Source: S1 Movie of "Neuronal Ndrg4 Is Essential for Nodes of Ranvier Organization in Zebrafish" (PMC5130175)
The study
The authors work on zebrafish embryos and larvae and test what the gene ndrg4 does in the peripheral nervous system, especially in myelinated axons. They use CRISPR mutants and morpholino knockdown, and compare these with controls.

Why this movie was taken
It is the wild-type reference for a touch-evoked motility test; companion movies show ndrg4-deficient fish. The larvae are wild type, 3 days post fertilization. By the methods, touch tests were done at room temperature and recorded with a Zeiss Lumar.V12 stereoscope and an AxioCam MRc camera. It is a single-panel greyscale view with no fluorescent marker; dark areas are not a reporter signal. More than one larva can be in the field. The blurred dark shapes are not explained in the paper. The touching tool, the time of touch, the frame interval and the scale are not given, and no clock or scale bar is visible in the first and last frames. The file has 231 frames but only about 61 distinct ones, so many are repeats.

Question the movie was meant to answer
Do wild-type larvae at this age move when touched, and if so, how?

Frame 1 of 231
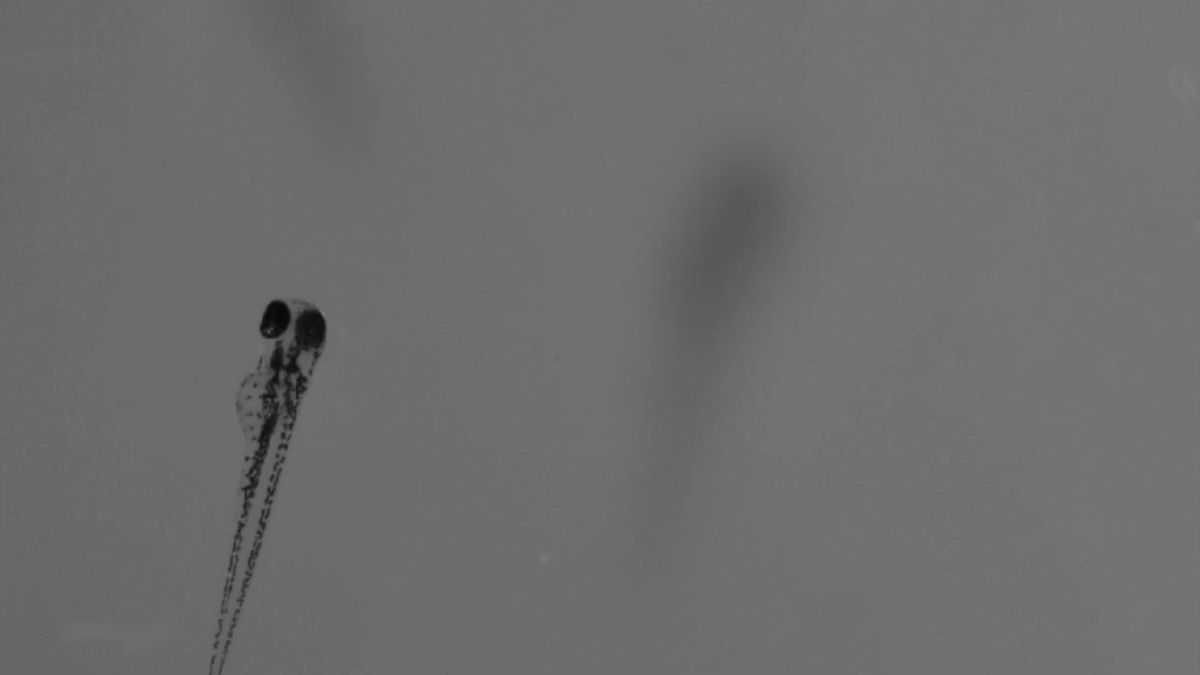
The touch-escape circuit of this wild-type larva appears to be at rest: the head and trunk are sharply outlined and the visible body axis is nearly straight, with no sign of the one-sided muscle contraction that bends a fish away from a stimulus. One frame cannot rule out slow drifting, and the end of the tail is out of view.

At 3 days the larva still feeds on its yolk, which bulges beneath the trunk. The dark eyes and the stripes of melanophores are natural pigment, so they report nothing about neural activity.

From other work, touch excites trigeminal sensory neurons in the head or Rohon-Beard neurons in the trunk. These drive hindbrain reticulospinal cells, including the Mauthner neurons, and spinal interneurons; trunk touch can evoke a turn through the spinal cord alone (PMC4904276). Motor neurons then contract muscle on one side while crossed inhibition silences the other, giving a fast bend followed by alternating swimming strokes. Myelination is only beginning at this age, so the test reads the whole path from skin to muscle, not myelin alone.

The large blurred shape beside the larva is broad at one end, tapers, and is tilted almost as the larva is, so it is probably the larva's own shadow on the surface below rather than a second fish. No touching tool is visible yet.

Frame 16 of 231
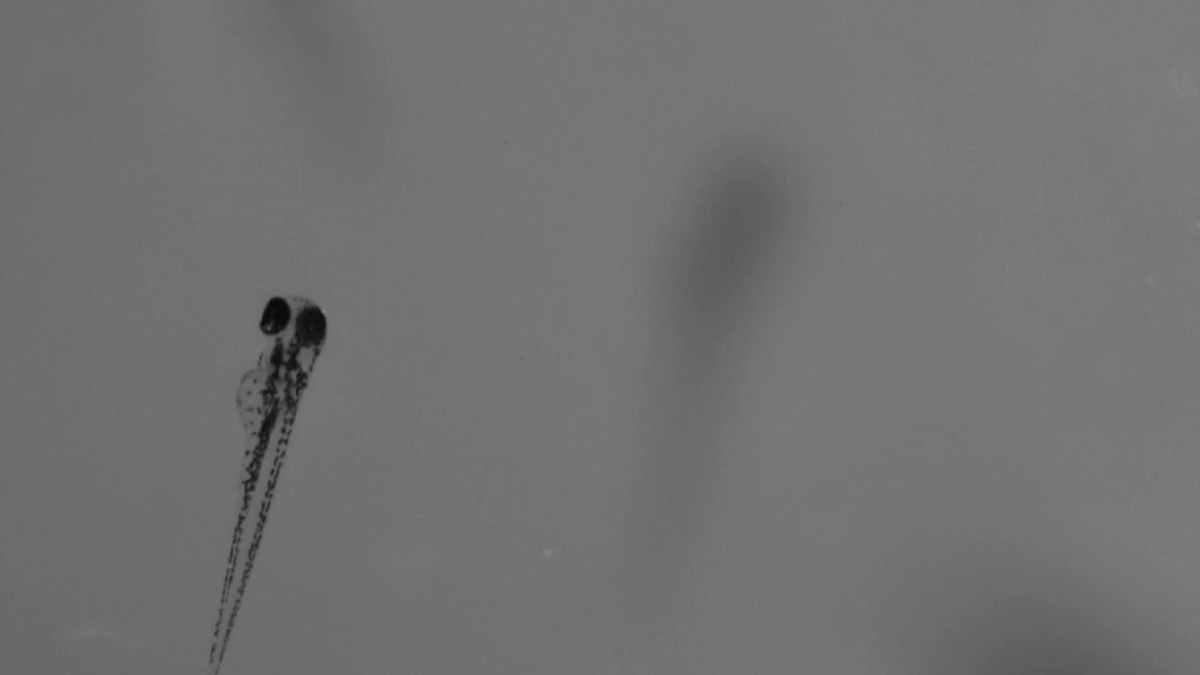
The larva's escape circuit stays quiet: its head, yolk and trunk hold the same place to within about one hundredth of a body length and keep the same nearly straight axis, so neither a one-sided bend nor swimming strokes are visible in these frames. Two states could look like this: touch neurons that have not yet been stimulated, or ones whose input has not reached the threshold of the hindbrain and spinal escape circuits. The first is more likely, since nothing is seen touching the skin. The stillness fits the normal resting habit of larvae this age, which from other work swim only in occasional bursts, and it gives a baseline for any later response.

A new blurred dark mass has entered at the field's edge, well away from this fish and beyond the tapered shape. It is as soft as the tapered shape, so it is probably the shadow of an approaching tool that is itself still out of view. The tapered shape stays as still as the larva and keeps its tilt, as the larva's own shadow would.

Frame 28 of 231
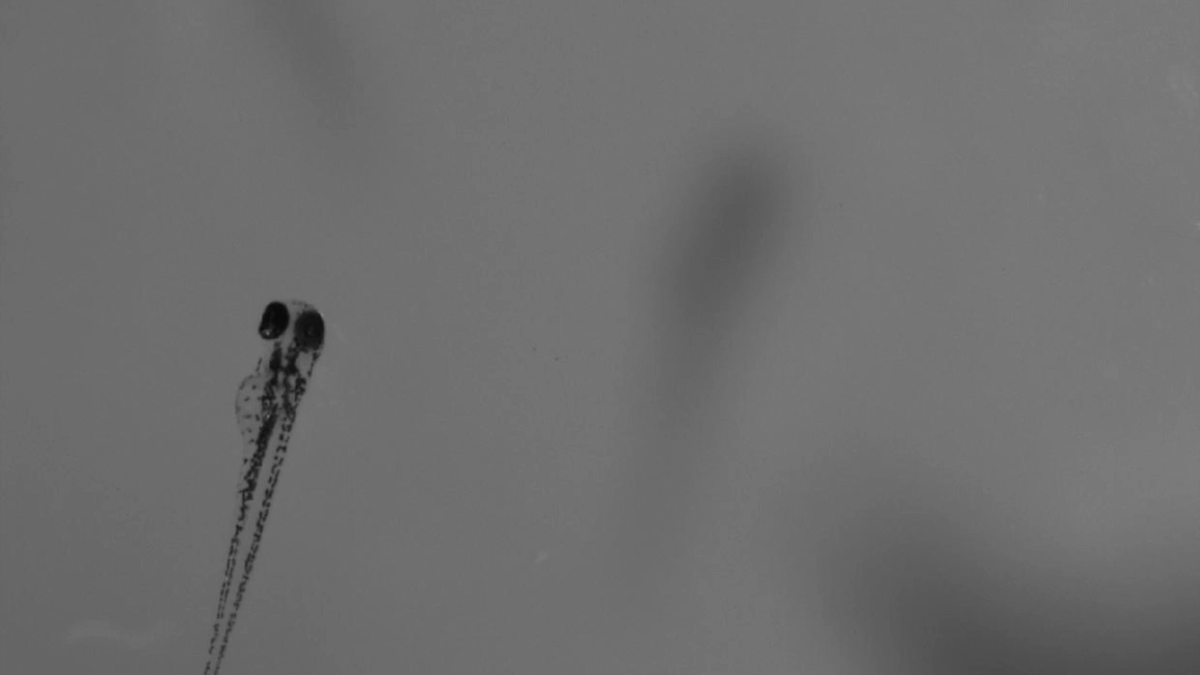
The larva's escape circuit has still not fired, even though the likely stimulus is now closer. The head, yolk and visible trunk keep the same place and straight axis, so any escape large enough to displace the fish can be excluded, although a brief twitch between recorded frames cannot.

The blurred mass barely changes at first, then spreads abruptly inward to near the tail end of the larva's probable shadow. It is much broader than that shadow and enters from outside the field, which strengthens the reading of a tool or hand casting a shadow ahead of itself. The tool is not yet in view and nothing overlaps the fish, so its touch neurons are probably still unstimulated.

The passing shade could be a visual cue. From other work, visual escapes from looming objects mature later than the touch response, and any such cue here evidently stays below the threshold for a visible escape. Whether the tool has entered the water yet cannot be told, so this stillness does not test the lateral line.

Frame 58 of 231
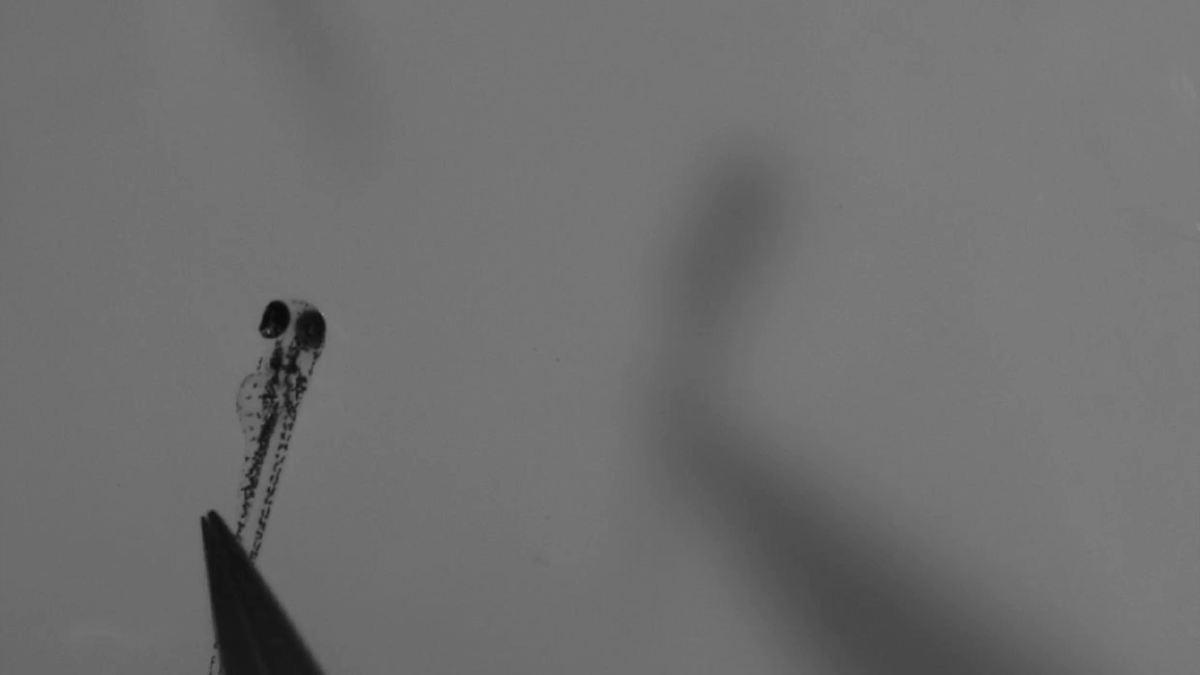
The larva is still at rest, but the stimulus has now reached its trunk region. A pair of forceps comes in from the tail side, and its tips sharpen toward the larva's focal plane as they cross the line of the posterior trunk. The head and yolk stay in place, and the short stretch of tail still visible beside the forceps is undisplaced, so no escape bend has begun.

The forceps' shadow draws in toward its tip as it advances, then meets the larva's shadow just where the forceps meet the larva. The tip has therefore come down close to the larva's depth, so contact is possible now, although overlap still does not prove it.

If the tips press the skin here, Rohon-Beard endings are the likely first responders. From other work, trunk touch neurons turn a fish within tens of milliseconds (PMC4904276), so stillness suggests that effective contact has not yet occurred or is only just starting. The nearness of the forceps alone has not evoked a visible escape.

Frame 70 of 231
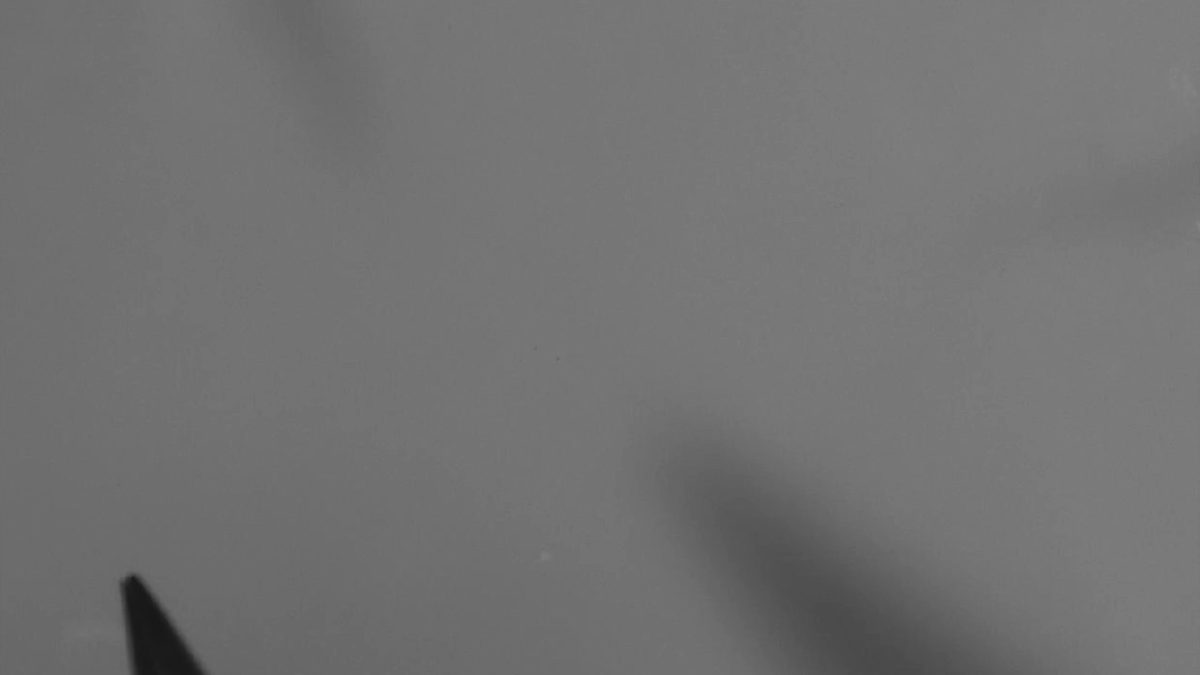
The larva has now fired its escape response. After holding still with the forceps across its posterior trunk, it turns by about 55-70 degrees and darts about two body lengths between neighbouring recorded images. Only its yolk and gently curved tail remain in view, and soon it has left the field.

The abrupt switch from rest to fast travel fits touch input finally crossing the escape threshold, probably through Rohon-Beard neurons. A spontaneous swim or a response to water movement is less likely given the timing, but contact itself is not resolved. The first bend falls between images, so the movie cannot show whether Mauthner cells led it or whether it was a local spinal reflex, which from other work can by itself produce a turn to trunk touch (PMC4904276). The curved tail is consistent with an ongoing swimming stroke, and the distance covered implies that motor neurons and trunk muscle generated strong propulsion.

The tapered blur jumps and reorients with the fish, then slides out after it, as the larva's shadow should. The forceps withdraw only afterwards.

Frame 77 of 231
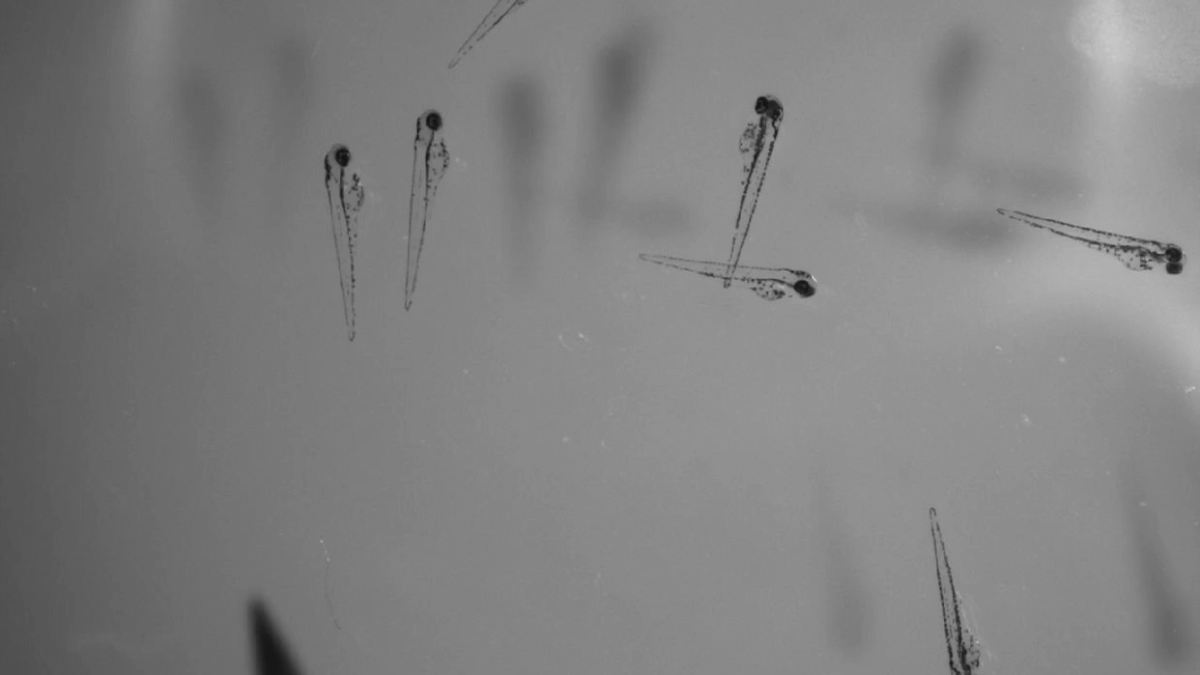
Seven larvae now appear, all or partly in view, and all seem to be at rest: every visible body axis is nearly straight, with no one-sided bend or swimming stroke. They did not swim in together. Each fish is much smaller than before, so the recording has cut to a new, lower-magnification view, and the larva that escaped can no longer be followed. One image also cannot exclude slow drifting.

The forceps wait at the field's edge, away from every fish, so this is probably the baseline of a new touch trial. Several larvae lie on their sides, showing one eye and the yolk in profile, while others show both eyes. No inflated swim bladder is evident; from other work larvae first fill it at around 3-4 days (PMC10281257), so lying on the side is normal at this age and need not signal weakness.

The blurred shapes repeat the larvae's outlines and orientations at an offset, which further supports reading them as shadows.

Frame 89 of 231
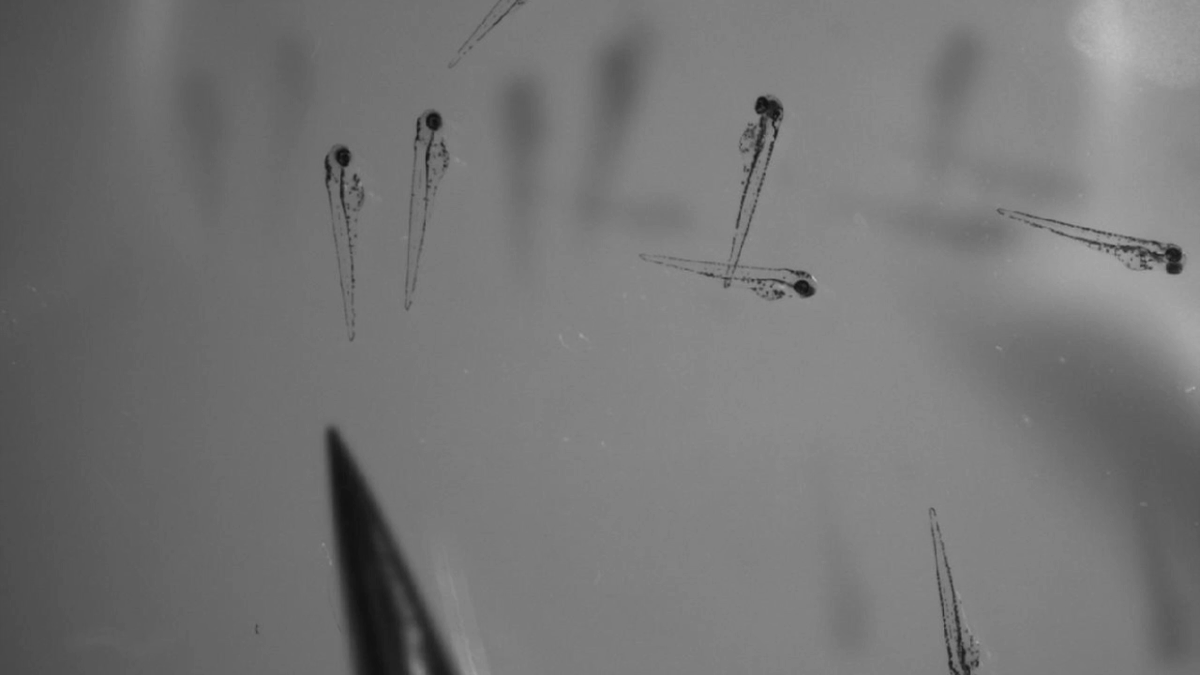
All seven larvae stay at rest as the forceps approach, so the escape circuit has not been driven past threshold in any of them. Each fish keeps its place to within about a hundredth of a body length and its axis stays straight, which now rules out noticeable drifting and gives this trial a stable baseline.

The forceps advance in steps toward the tail of the nearest side-lying larva and sharpen as they near its focal plane. They stop about half a body length short, so that larva's Rohon-Beard endings have almost certainly not been pressed.

The forceps' probable shadow lies far from the tip compared with the larvae and their shadows, and no ripple or waterline shows around the tool, so it is probably still above the water. The stillness therefore says little about the lateral line, whose neuromasts from other work are already present along the tail at this age. What the larvae do experience is the passing shade: the shadow broadens between two other larvae, and they do not react.

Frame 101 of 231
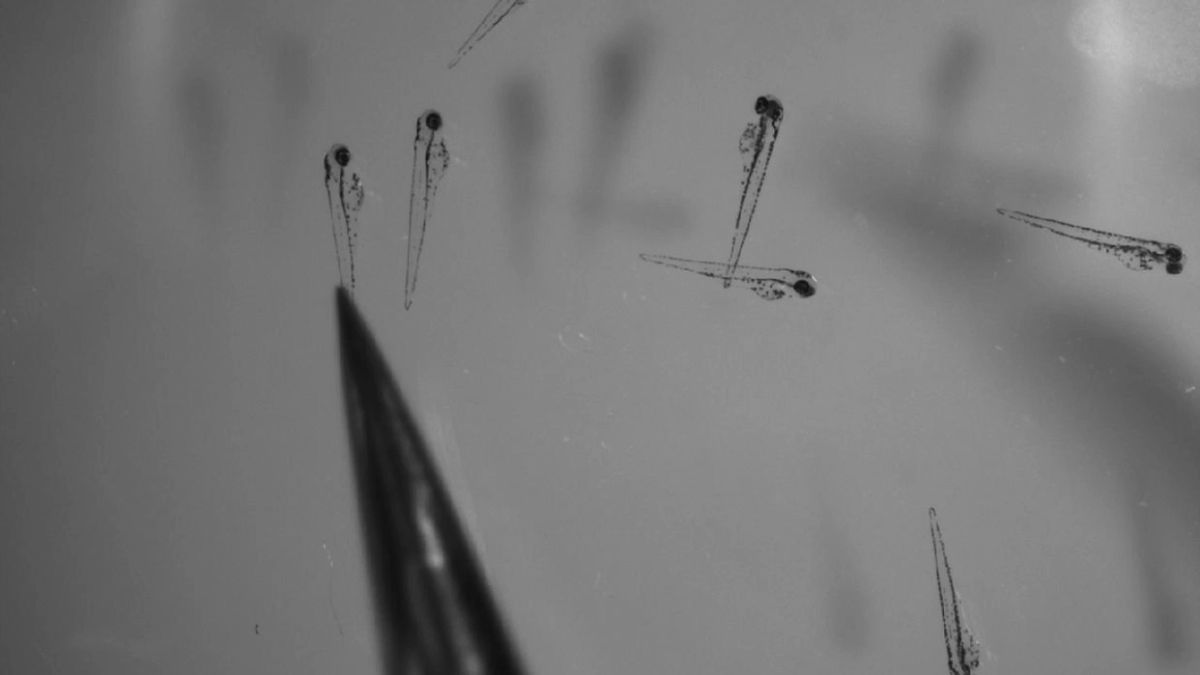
The larva's escape circuit still has not fired, although the forceps now overlap the last quarter or so of its tail. The forceps wait through the first part of the interval, then advance. The fish's head, yolk and uncovered trunk stay in place and straight, with no sign of a bend, and the other six larvae are also undisturbed.

Contact is probably not made yet. The forceps' likely shadow lies much farther from its tip than the larvae's shadows lie from their bodies, in roughly the same direction, which suggests the tip is still above the fish. The tail's Rohon-Beard endings would then remain unpressed. A touch too light, or too recent, to have produced movement is the alternative.

No ripple or waterline surrounds the forceps, so they have probably not broken the water surface, and neither touch nor lateral-line neurons have been tested yet. The resting neighbours serve as internal controls: a later response by this larva alone would point to a local stimulus rather than a general disturbance.

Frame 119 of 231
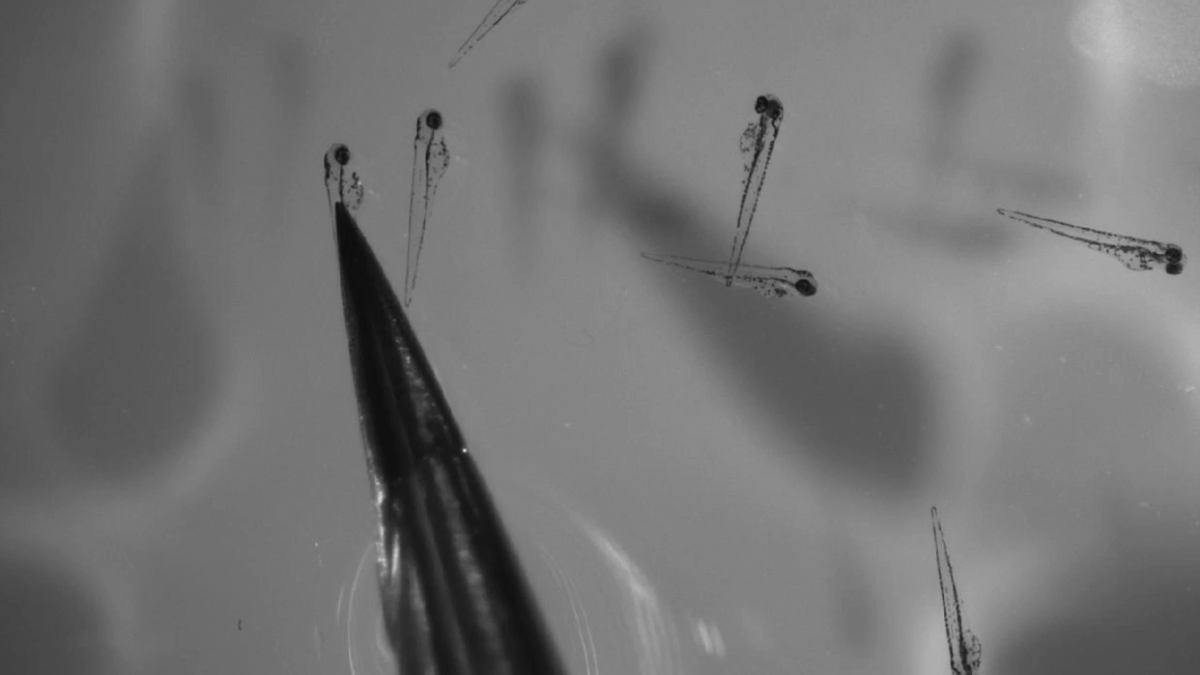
The target larva still has not fired its escape response, although the forceps now cover it from the tail almost to the yolk. Its head and yolk hold their place, so either its Rohon-Beard endings remain unpressed or any contact has been too light or too recent to move the body. The hidden trunk could conceal a small twitch.

The neighbour's tail curves toward the forceps and is then straight again, while its head stays put. This could be a brief one-sided tail contraction, but the curved water surface around the forceps probably distorted its image, so I would not count it as a response. The other larvae remain at rest.

Rings, a waterline and bright-rimmed shadows around the forceps show that they have only now broken the surface, so this is the first moment that water flow could reach the larvae's lateral-line hair cells. The entry should disturb the water, yet no larva visibly swims away, so any such input stays below the threshold for a visible escape.

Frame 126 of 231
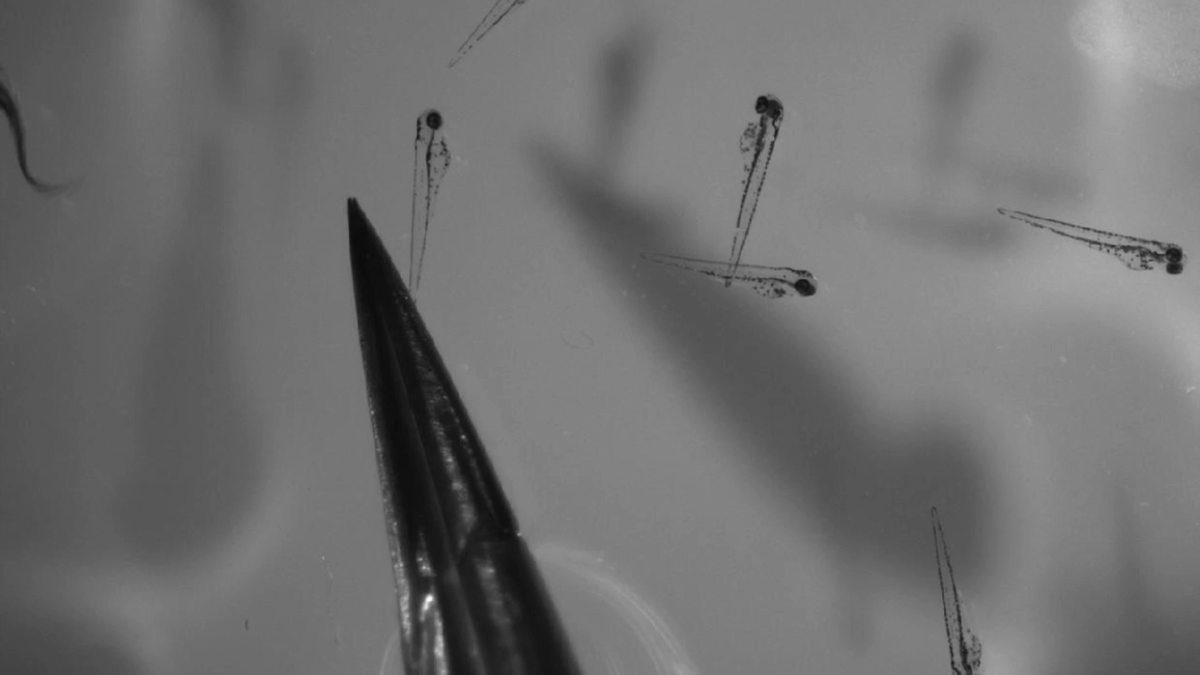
The target larva has now fired its escape response: it holds still through most of the interval, then by the next distinct image has shot more than a body length to the field's edge, heading obliquely away from the forceps. Only its trailing tail remains in view, curved in an S. Opposite bends along one tail show that muscle is contracting on opposite sides at different levels, as expected of a swimming wave passing tailward, so the spinal circuits have probably moved beyond the first bend, which fell between images.

The forceps' shadow now lies about as far from its tip as the larvae's shadows lie from their bodies, so the tip has reached their depth. Together with the six neighbours staying still, even the one beside the forceps, this favours local touch of the trunk or tail, probably through Rohon-Beard neurons, over a general water disturbance. Contact itself remains unseen, and strong local flow is still possible.

